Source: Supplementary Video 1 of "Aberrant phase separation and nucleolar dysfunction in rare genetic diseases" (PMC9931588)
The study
The authors study HMGB1, a DNA-binding protein with a disordered, acidic C-terminal tail, and frameshift variants that change this tail in people with a rare malformation syndrome. They compare normal and variant proteins in the test tube and in cultured human cells.

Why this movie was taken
It is part of the basic test-tube description of the normal protein. There are no cells. Recombinant full-length HMGB1 fused to eGFP (green; brighter means more protein) was purified from bacteria and mixed with a crowding agent (10% PEG-8000) on a chambered coverslip. The text cites the movie for wild-type HMGB1; the caption itself does not state the variant or the protein concentration. The green objects are protein droplets. Droplet assays in the paper were imaged on a confocal microscope with a 63x oil objective. Single panel; the clock at bottom left is mm:ss and runs from 00:00 to 01:56 over 59 frames, about 2 s apart. Scale bar 1 µm.

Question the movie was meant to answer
How do droplets of this protein behave over about two minutes, in shape, size, position and relation to each other?

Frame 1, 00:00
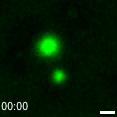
HMGB1-eGFP has already separated into two phases: a protein-rich condensed phase, seen as two bright round droplets, and a protein-poor solution around them, which is nearly dark. HMGB1 carries two positively charged DNA-binding HMG boxes and a disordered tail of acidic residues. With no DNA or cells present, the droplets probably form through many weak, reversible contacts, such as attraction between the basic boxes and the acidic tail of neighbouring molecules. PEG takes up volume and favours these contacts, so the protein condenses at a lower concentration than it otherwise would.

The larger droplet is roughly 1.5 µm across and the smaller a little under 1 µm, with about 1 µm of dilute solution between their edges. Both look round, as surface tension would make a liquid, but a single image cannot separate a liquid from a gel that set while round, and at this size optical blur also rounds outlines. The smaller droplet's lower brightness need not mean less concentrated protein, since blur and focus dim small objects.

The movie tests the material state. Liquid droplets should diffuse and, if they touch, merge and relax into one sphere; solid-like ones would stick and keep a joined outline. For now they are separate.

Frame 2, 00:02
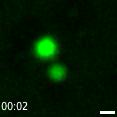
The two HMGB1 droplets are moving freely in the PEG solution and, over this step, towards each other. Each shifts by roughly a quarter of a micrometre, and their centres close from about 2.1 to 1.8 µm. Stage drift would carry both equally, so at least this relative movement is real and they are not both fixed to the glass. Steps of this size in 2 s are plausible for Brownian motion of micrometre-sized bodies in a solution several times more viscous than water. One step cannot show attraction; chance would do.

The smaller droplet becomes abruptly wider, by nearly half, and about a quarter dimmer. Its edge stays almost as sharp and its summed HMGB1-eGFP signal does not fall, so simple defocus fits less well than a change of shape: it may have landed on the coverslip and flattened there, leaving a broader, thinner layer of protein. Protein leaving it should not broaden it, and real swelling within 2 s is unlikely. One step cannot prove landing; a landed droplet should now stop moving. Dark solution still shows between the two, so the liquid-or-solid question remains open.

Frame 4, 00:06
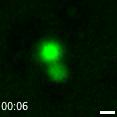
The two HMGB1 droplets have come close enough that their images now join, though they have not merged. Their centres stay about 1.8 µm apart until 00:04, then close to roughly 1.4 µm by 00:06, because the larger droplet moves about 0.35 µm while the smaller stays in place. Uneven steps like this fit random diffusion of the larger droplet better than a steady pull, though two steps cannot exclude attraction.

The smaller droplet has not moved measurably since 00:02, although a smaller free body should diffuse faster than its neighbour. It has also become slightly wider and dimmer. Together these suggest that it is stuck to the coverslip and slowly spreading on it.

Weak HMGB1-eGFP signal fills the former gap, and the smaller droplet looks stretched towards its neighbour. This could be the first liquid neck, but overlapping blur is at least as likely, because the larger droplet may be passing above the adhered one. Two separate centres of very different brightness remain, so their protein has not pooled. If they are touching and liquid, the neck should now widen and the pair round up.

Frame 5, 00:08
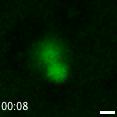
The larger HMGB1 droplet has probably moved out of the focal plane while the smaller one stays where it was; they have not visibly fused. The larger one loses most of its peak brightness and spreads into a wide, soft-edged haze, and the summed HMGB1-eGFP signal of the pair falls by about a quarter, while the spacing stays near 1.3-1.4 µm. Dissolving this fast is unlikely with PEG and protein unchanged. Draining into its neighbour fits poorly too, since the smaller droplet hardly brightens, an increase that the overlapping haze can explain, and it does not clearly grow.

Vertical Brownian motion of around half a micrometre in 2 s is plausible here and could dim a droplet strongly in a thin confocal section. A shift of focus would have blurred both droplets, yet the smaller one keeps its edge, so the droplets probably sit at different heights, the smaller one held at the glass and the larger still free. This weakens the liquid-neck reading at 00:06: the signal between them may be mostly overlapping blur. Contact, and with it the material state, remains unresolved.

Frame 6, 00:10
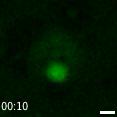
The larger HMGB1 droplet has probably drifted further out of the focal plane, leaving the smaller one alone in focus; the two have not fused. The larger droplet is now only a very faint haze about 3 µm wide, roughly twice its original diameter, as defocus would produce. Dissolution could also dim it, but losing a 1.5 µm droplet within 2-4 s while its smaller neighbour persists is unlikely, because smaller droplets are normally the less stable ones.

The smaller droplet keeps its place, round outline and approximate brightness. Had it absorbed its neighbour, it should have grown to about 1.6 µm and probably shifted toward their shared centre, and it did neither. The signal that joined them is gone, so the liquid neck considered at 00:06 now looks unlikely and overlapping blur explains it better. The droplets seem to have passed at different heights, so their material state is still untested.

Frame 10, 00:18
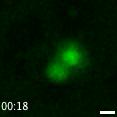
The larger HMGB1 droplet has probably diffused back into the focal plane, so it did not dissolve or empty into its neighbour. Its haze grows somewhat stronger by 00:12 and lingers to 00:16 while drifting sideways around the smaller droplet; then, within 2 s, a bright core reappears, shifted by roughly half a micrometre. Such an uneven step fits Brownian motion in three dimensions. A different droplet arriving is possible, but the continuous haze argues against it. The core is only about 1 µm wide inside a broader halo, perhaps because the confocal plane cuts near the droplet's top or bottom.

The smaller droplet does not move measurably over these 8 s, while its larger neighbour wanders by up to half a micrometre per step. A smaller free body should diffuse faster, so this strengthens the reading that it has been stuck to the coverslip since about 00:02.

Their centres are about 1.4 µm apart, with weak signal between two distinct peaks. Blur or touching edges could produce this; there is no fusion yet.

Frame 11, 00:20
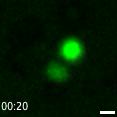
The larger HMGB1 droplet has returned to the focal plane and moved away from the smaller one without fusing. Its sharp, round outline is again roughly 1.4-1.5 µm across, and its brightness has recovered, so it lost little protein while hazy; this strengthens the out-of-focus reading and argues against dissolution or draining. It moves about 0.5 µm sideways in 2 s, widening the centre spacing from about 1.4 to 1.7 µm, a large but plausible Brownian step.

The signal between the droplets falls nearly to background, so the weak link at 00:18 was probably overlapping blur. Brief touching without sticking remains possible, but a lasting bridge does not.

The smaller droplet stays in place and dims modestly, partly perhaps because its neighbour's haze no longer overlaps it. If it is resting on the glass, a slight focus shift could also contribute. Without clear contact, the round shape alone still cannot tell liquid from gel.

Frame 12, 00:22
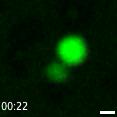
The larger HMGB1 droplet has stopped moving sideways and suddenly looks wider, probably because it has just reached the coverslip and begun to flatten against it. Its bright outline widens by roughly 0.4 µm, to about 2 µm, and stays equally sharp, while its centre shifts by less than 0.05 µm after a step of nearly half a micrometre just before. The smaller droplet also widened with a sharp edge at 00:02 and has not moved since. A vertical move that lets the focal plane cut nearer the droplet's widest part would also broaden the image, and one still step can occur by chance, so landing is likely rather than certain.

Real growth is unlikely: it would mean about doubling the volume in 2 s, and the smaller droplet loses no measurable signal. Fusion with an unseen droplet above or below is possible, but nothing here shows it.

The two images now meet at their edges, with centres still about 1.7 µm apart. If both rest on the glass they lie at the same level, so this approach is more likely to be real contact than the earlier overlaps. Both keep their own outline and no clear neck forms yet, so liquid or gel remains undecided.

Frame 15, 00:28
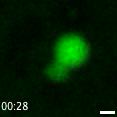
The two HMGB1 droplets have probably begun to join while the larger one spreads on the coverslip. Since 00:22 the larger droplet has hardly moved, although it took half-micrometre steps before, and its outline widens by about 0.2 µm while its peak brightness falls. The summed HMGB1-eGFP signal stays nearly constant. When this droplet really left the focal plane at 00:08-00:10, the signal roughly halved, so flattening into a broader, thinner cap fits better than defocus. Other protein condensates with low surface tension also wet and spread on bare glass (PMC10586374).

Spreading also explains how two immobile droplets could meet: their footprints would grow towards each other. The connection appears by 00:24 and is about 1.2 µm wide by 00:28, much stronger than when the two stood at a similar spacing at 00:20, and the smaller droplet's side gains signal as the larger dims. Blur from the growing larger droplet may add to it, but a true neck is now the better reading.

The notch between the two is already shallower than at 00:24, as expected if protein flows into it, but the pair is far from round. Whether this is a viscous liquid or a softer gel cannot yet be told.

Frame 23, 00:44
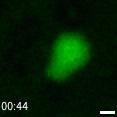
The two HMGB1 droplets are now coalescing, slowly, as viscous liquids do. The bridge between them widens steadily from roughly 1.2 to 1.7 µm over 16 s, and the pinched waist of 00:28 fills into a nearly straight-sided pear. Much of the notch fills by about 00:38, and the change then slows.

Surface tension probably drives this: the curved notch is costly in surface area, so protein flows into it first. Continued spreading on the glass probably helps, since the larger end still broadens slightly. The far ends hardly move and the pair stays about 3.5 µm long, so full rounding has yet to come. High internal viscosity could explain the slow pace, and adhesion to the glass could hold the ends in place.

The larger end dims by about a quarter while the smaller end brightens modestly, and the summed HMGB1-eGFP signal stays nearly the same. Bleaching or defocus should have lowered that sum, so protein is probably being redistributed: the thicker cap flattens and some of it moves through the bridge. A rigid solid now looks unlikely, but a soft, viscoelastic gel that stops partway remains possible.

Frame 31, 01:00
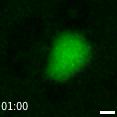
The joined HMGB1 droplets are still relaxing towards one rounder body, but much more slowly than before. Over these 16 s the waist gains only about 0.1 µm, leaving a blunt pear with almost no notch on either flank. The far ends stay about 3.4-3.5 µm apart, and the narrow end, once the smaller droplet, keeps its place.

Slowing is expected in a viscous liquid: as the sharp notch disappears, the curvature differences that drive protein flow become weaker. Partial setting of the protein network, or adhesion to the glass, would also slow it, and the movie cannot yet separate these.

HMGB1-eGFP signal evens out between the broad and narrow ends and no boundary marks the old interface, consistent with one continuous protein phase, although blur could hide a boundary.

From 00:48 to about 00:52 a faint, broad haze appears in the solution a few micrometres away, nearly goes, and weakly returns at 00:56. It is probably another droplet drifting above the focal plane, like the larger droplet at 00:10. If so, the solution still lets droplets move, and the stillness of the joined body comes from its own attachment. Continued shortening would favour a slow liquid; a pear that persists would favour arrest or pinning.

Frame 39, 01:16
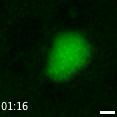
The joined HMGB1 body has almost stopped changing shape, and it now looks held in place, probably by adhesion to the coverslip. Over 16 s it keeps its blunt pear outline, about 3.4 µm long. The waist still fills slightly, by about 0.1 µm, but the narrow end does not retract beyond frame-to-frame variation. The body also hardly drifts or turns, whereas a free body of this size in PEG solution should wander by roughly half a micrometre or more. A faint haze brightens nearby at 01:04 and fades within a few seconds, probably a free droplet passing out of focus, so movement in the solution has not stopped.

A simple free liquid that filled most of its notch within about 16 s should have shortened noticeably in the following 32 s, so slow flow alone now explains the shape less well. Pinning at the glass could stop a still-liquid droplet short of a sphere, and it is known to distort fusion kinetics of droplets sitting on slides (PMC10586374). Partial setting of the protein network could too, and one does not exclude the other. HMGB1-eGFP stays bright and shows no internal boundary, so neither strong bleaching nor dissolution is evident.

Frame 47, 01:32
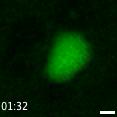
The joined HMGB1 body did not visibly change shape over these 16 s: it stays a blunt pear about 3.4 µm long, and small wobbles of its narrow end come and go between frames. With the preceding 16 s, this makes about half a minute with almost no rounding, drift or turning. That strengthens the case for attachment to the coverslip, since a set but free body should still wander and rotate.

Attachment does not settle the material state. A liquid whose contact line is pinned on the glass can keep a non-circular footprint, and a partly gelled network could hold the same outline. HMGB1-eGFP brightness also holds steady, so there is no sign of net protein loss or strong bleaching. The nearly even interior fits one condensed phase but does not show whether molecules still move within it; photobleaching recovery would test that.

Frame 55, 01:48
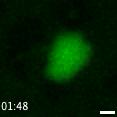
The joined HMGB1 body again did not visibly change. It remains a blunt pear about 3.4 µm long in the same place and orientation, and small shifts at its narrow end are no larger than the flicker between neighbouring frames.

The extra time sharpens one point. Most of the notch filled in about 16 s, but in the 64 s since 00:44 the body has shortened by only about 0.1 µm, close to the measurement error. A free liquid with constant viscosity should be nearly round by now, so something is probably opposing surface tension. Pinning to the glass explains both the fixed shape and the lack of wandering; stiffening of the protein network could add to it, but would not by itself hold the body still.

HMGB1-eGFP signal stays roughly steady, so the condensate shows no large net loss or gain of protein. That does not tell whether molecules are exchanging with the solution. The movie therefore supports fusion followed by arrest short of a sphere, without showing how fluid the interior remains.

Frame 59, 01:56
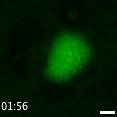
The joined HMGB1 body ends the movie essentially unchanged, still a blunt pear about 3.4 µm long in the same place; its narrow end flickers but neither retracts nor rounds in.

Its size offers another clue. Its image covers roughly twice the combined area of the two droplets at the start, when both were sharp and free. Merging into a free sphere should have reduced that area. The condensate has probably wetted and flattened on the coverslip, which would also explain the pinning. Since 00:26 the summed HMGB1-eGFP signal has stayed within about 10% while the body broadened and its brightest part dimmed, which fits spreading of the same protein better than defocus or a large gain from the solution. A small loss by bleaching could be hidden in this.

Overall, the droplets first moved independently, became immobile one after the other, then met and coalesced slowly and stopped short of a sphere. This supports early liquid-like behaviour, but pinning and partial gelation remain unresolved as causes of the arrest.

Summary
HMGB1-eGFP separates into protein-rich droplets and a dilute solution. Weak, reversible contacts, probably between the basic boxes and acidic tails of neighbouring molecules, could hold the droplets together, with PEG favouring condensation. At 00:00 two round droplets are separate. At 00:02 the smaller one becomes wider and dimmer with a still-sharp edge and then stays put, so it has probably landed on the coverslip and flattened. The larger one keeps wandering in steps of up to half a micrometre, fading to a haze at 00:10 and returning sharp by 00:20, so it probably left the focal plane rather than dissolved.

At 00:22 the larger droplet also stops and widens. A bridge appears by 00:24 and the notch mostly fills by about 00:44, as expected if surface tension draws viscous protein into it. Meanwhile the larger end dims and the smaller end brightens a little, with the summed signal nearly constant. The joined body then changes very little, remaining a blunt pear about 3.4 µm long until 01:56. Attachment to the glass probably holds it, with partial gelation possible.

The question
The movie answers this partly. The droplets begin round and mobile, become immobile one after the other (00:02 and 00:22), join (00:24 to 00:44), then remain one fixed, non-spherical body (01:16, 01:56). Changes in apparent size come from vertical movement (00:08 to 00:18) and probably from flattening on the glass, so they do not measure growth. Filling of the notch favours a viscous, liquid-like phase over a rigid solid. However, there is one joining event, the moment of contact is blurred, and rounding is incomplete. Glass pinning and stiffening could both explain that. The movie does not measure molecular exchange inside the condensate or with the solution.

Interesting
1. Each droplet widens, dims and becomes still within one or a few frames, and the joined image covers about twice their starting area. Summed signal is kept, whereas real defocus at 00:10 halved it. HMGB1 probably wets the glass, as other condensates do (PMC10586374), and spreading footprints may have brought the droplets together, making this partly surface-driven joining. Fairly sure of wetting, less of the cause of contact. Test with z-stacks and passivated or differently charged coverslips.

2. Most of the notch fills in roughly 16 s, but rounding then stalls, while faint hazes at 00:48 and 01:04 suggest other droplets still drift freely above. The condensate may be pinned or ageing into a network. Pinning is likely; ageing is a guess. Test with optical-tweezer fusion away from glass, and photobleaching recovery at increasing ages.

3. A very faint spot beyond the larger droplet keeps its place from 00:00 to 01:56. It could be HMGB1 adsorbed on glass, perhaps a site where condensation could begin, or a detector artefact. Low confidence. Test by moving the stage, bleaching the spot, and imaging eGFP alone.

